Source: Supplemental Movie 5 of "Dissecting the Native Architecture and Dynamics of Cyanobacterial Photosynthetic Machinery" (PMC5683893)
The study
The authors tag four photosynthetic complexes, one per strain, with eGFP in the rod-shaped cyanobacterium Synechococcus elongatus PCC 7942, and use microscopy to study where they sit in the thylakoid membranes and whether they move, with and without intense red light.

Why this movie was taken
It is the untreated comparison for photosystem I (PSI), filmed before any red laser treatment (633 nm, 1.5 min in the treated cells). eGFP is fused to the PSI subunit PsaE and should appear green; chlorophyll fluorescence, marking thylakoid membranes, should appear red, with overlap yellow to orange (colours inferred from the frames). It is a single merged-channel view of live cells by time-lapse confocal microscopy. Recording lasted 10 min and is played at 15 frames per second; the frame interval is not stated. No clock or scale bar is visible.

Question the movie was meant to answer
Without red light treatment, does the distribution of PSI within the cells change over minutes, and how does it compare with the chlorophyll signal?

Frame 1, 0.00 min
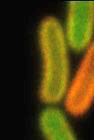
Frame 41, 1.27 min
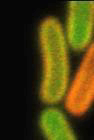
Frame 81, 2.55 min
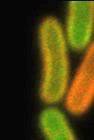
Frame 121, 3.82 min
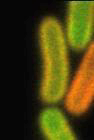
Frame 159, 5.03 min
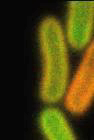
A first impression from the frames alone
Neighbouring cells hold very different PsaE-eGFP to chlorophyll ratios. The frames show at least three classes among four cells, and their order never changes. The lower neighbour lies pole to pole with the complete cell yet is much richer in eGFP. If these two were recent sisters, which their position suggests but does not prove, they should have inherited similar thylakoids, so a large difference would be unexpected. S. elongatus is polyploid, so incomplete replacement of native psaE is possible. Other candidates are different chlorophyll or PSII content, green autofluorescence of stressed cells, or detached PsaE-eGFP. Whether the difference is in PSI per cell or only in the tag changes what the movie reports.

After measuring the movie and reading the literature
Neighbouring cells differ in green-to-red fluorescence ratio
Four neighbouring cyanobacteria keep different ratios of tagged photosystem I signal to chlorophyll signal for ten minutes, which fits the cell-to-cell variation already reported for such cultures, but the cause in these four cells is untested.

What cannot be tested comes first. There is no untagged control, spectrum, viability stain, lineage or PSI-core label, so the cause of the colour differences stays open.

The pixels support the observation in 4 of 4 cells. Green-to-red ratios start at 0.49 (orange), 0.87 (complete cell) and 1.28 (both green neighbours), and the three classes never overlap in ten minutes. The green pair swaps order and the spread shrinks from 2.6- to 2.1-fold.

The ratio is not PSI per chlorophyll. Red here is 670-720 nm emission under 488 nm light, mostly PSII and antenna emission (established knowledge), and between cells it varies more than green does. The orange cell has 1.5 times the complete cell's red and 17% less green; the pole-to-pole neighbour starts with 6% more green and 28% less red.

Location matters. In the two green cells green stays high in the middle where red dips. Their middle-to-rim ratio is 1.74 and 1.37 at the start, against 0.97-1.22 at all times in nine other cells. That points to some green away from the chlorophyll-rich rim, perhaps stress autofluorescence or eGFP off the membrane. The test also cuts the other way: the excess fades to 1.22 and 1.18 by the end, the lower cell is still 1.35-fold above the complete cell at the rim, and the orange cell's low ratio is uniform. Interior green is therefore only part of the story, and focus may contribute.

Repeats are mixed. All five other movies opened show some spread, but only two exceed 2-fold: a PSII movie and an ATPase movie with one nearly green-free cell. The other PSI movie spans 1.37-fold. Large spread is thus not unique to PSI and not universal.

Incomplete psaE replacement is made unlikely by the reported PCR and by the orange cell's remaining green, although rare cells would escape PCR. Sister asymmetry is untestable because no division is filmed.

The source paper quantified nearly this variable: GFP per PSI cell normalised to length and chlorophyll (S7 caption; image not viewable), with about 25% SD in Figure 3B. Its PSI panels show both extreme cell types without comment. Nearest literature, PMC7693714, reports huge cell-to-cell heterogeneity in Synechocystis PSI-YFP.

Verdict: real but ordinary. Best account is common cell-to-cell variation with some non-rim green in two cells, about 65%. It is a caution against reading neighbouring cells in these merges as PSI content.

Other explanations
1. Real difference in tagged PSI per thylakoid (about 18%). For: orange versus complete differs 1.7-fold at the rim, green follows red within both (r 0.91, 0.88), and the lower cell's rim ratio is 1.35-fold higher. Against: the red signal (670-720 nm, 488 nm excitation) is mostly PSII/antenna emission and changes with quenching, so it does not measure PSI; much of the orange cell's low ratio comes from high red. 
2. Incomplete psaE replacement (about 5%). For: polyploid species; one ATPase-strain cell is nearly green-free with normal red (0.27), 1 of 3 cells there. Against: PCR full segregation stated; the orange cell keeps about 83% of the complete cell's green. PCR would not exclude rare cells; not tested here. 
3. Focus or tilt alone (about 8%). For: both channels drift and mid/rim contrast falls with time in the green cells. Against: orange differs from the rest at rim and core alike, and classes never cross. 
4. Bleed-through or display scaling alone (about 3%). Bleed-through would raise green in the reddest cell, reducing the contrast; one scaling applies to all cells in a frame. 
5. Unequal inheritance between sisters (about 1%): no division filmed, kinship unknown, untestable. The other pole-to-pole pair (mmc8) had 0.92 and 1.03; 1 pair only.

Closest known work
Nearest: PMC7693714 (opened, passages): Synechocystis PSI-YFP with PSII and antenna channels; reports 'huge cell-to-cell heterogeneity' in the culture. Differs: species, tag, and emphasis on cell size and microdomains rather than whole-cell ratio of neighbours. 
PMC5683893 (source, opened): per-cell PSI-eGFP normalised to chlorophyll and length, histogram and SD; no comment on neighbours. 
PMC3247844 (opened, passages): green autofluorescence with chlorophyll loss marks non-viable Synechocystis; untagged cells. 
PMC8154081 (opened, passages): FLIM of PSI/PSII in S. elongatus cells; cites large between-cell variation in disconnected phycobilisomes in Synechocystis. 
PMC11022076 (opened, passages): heterogeneous surface-tag staining in S. elongatus, not explained by merodiploidy. 
PMC6478999 (search abstract only): polyploidy and cell size in a cyanobacterium. 
Left as new: only that three ratio classes sit side by side in one field and persist 10 min, and that the green pair has a fading interior green excess.

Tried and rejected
Watershed merged three cells, so masks were drawn by hand, twice. Template regression was unstable and is not relied on. My first draft said the green excess was largely interior and that other movies had comparable spread: the control profiles and the max/min count narrowed both. Supplement images could not be opened. Searches found no closer S. elongatus paper.

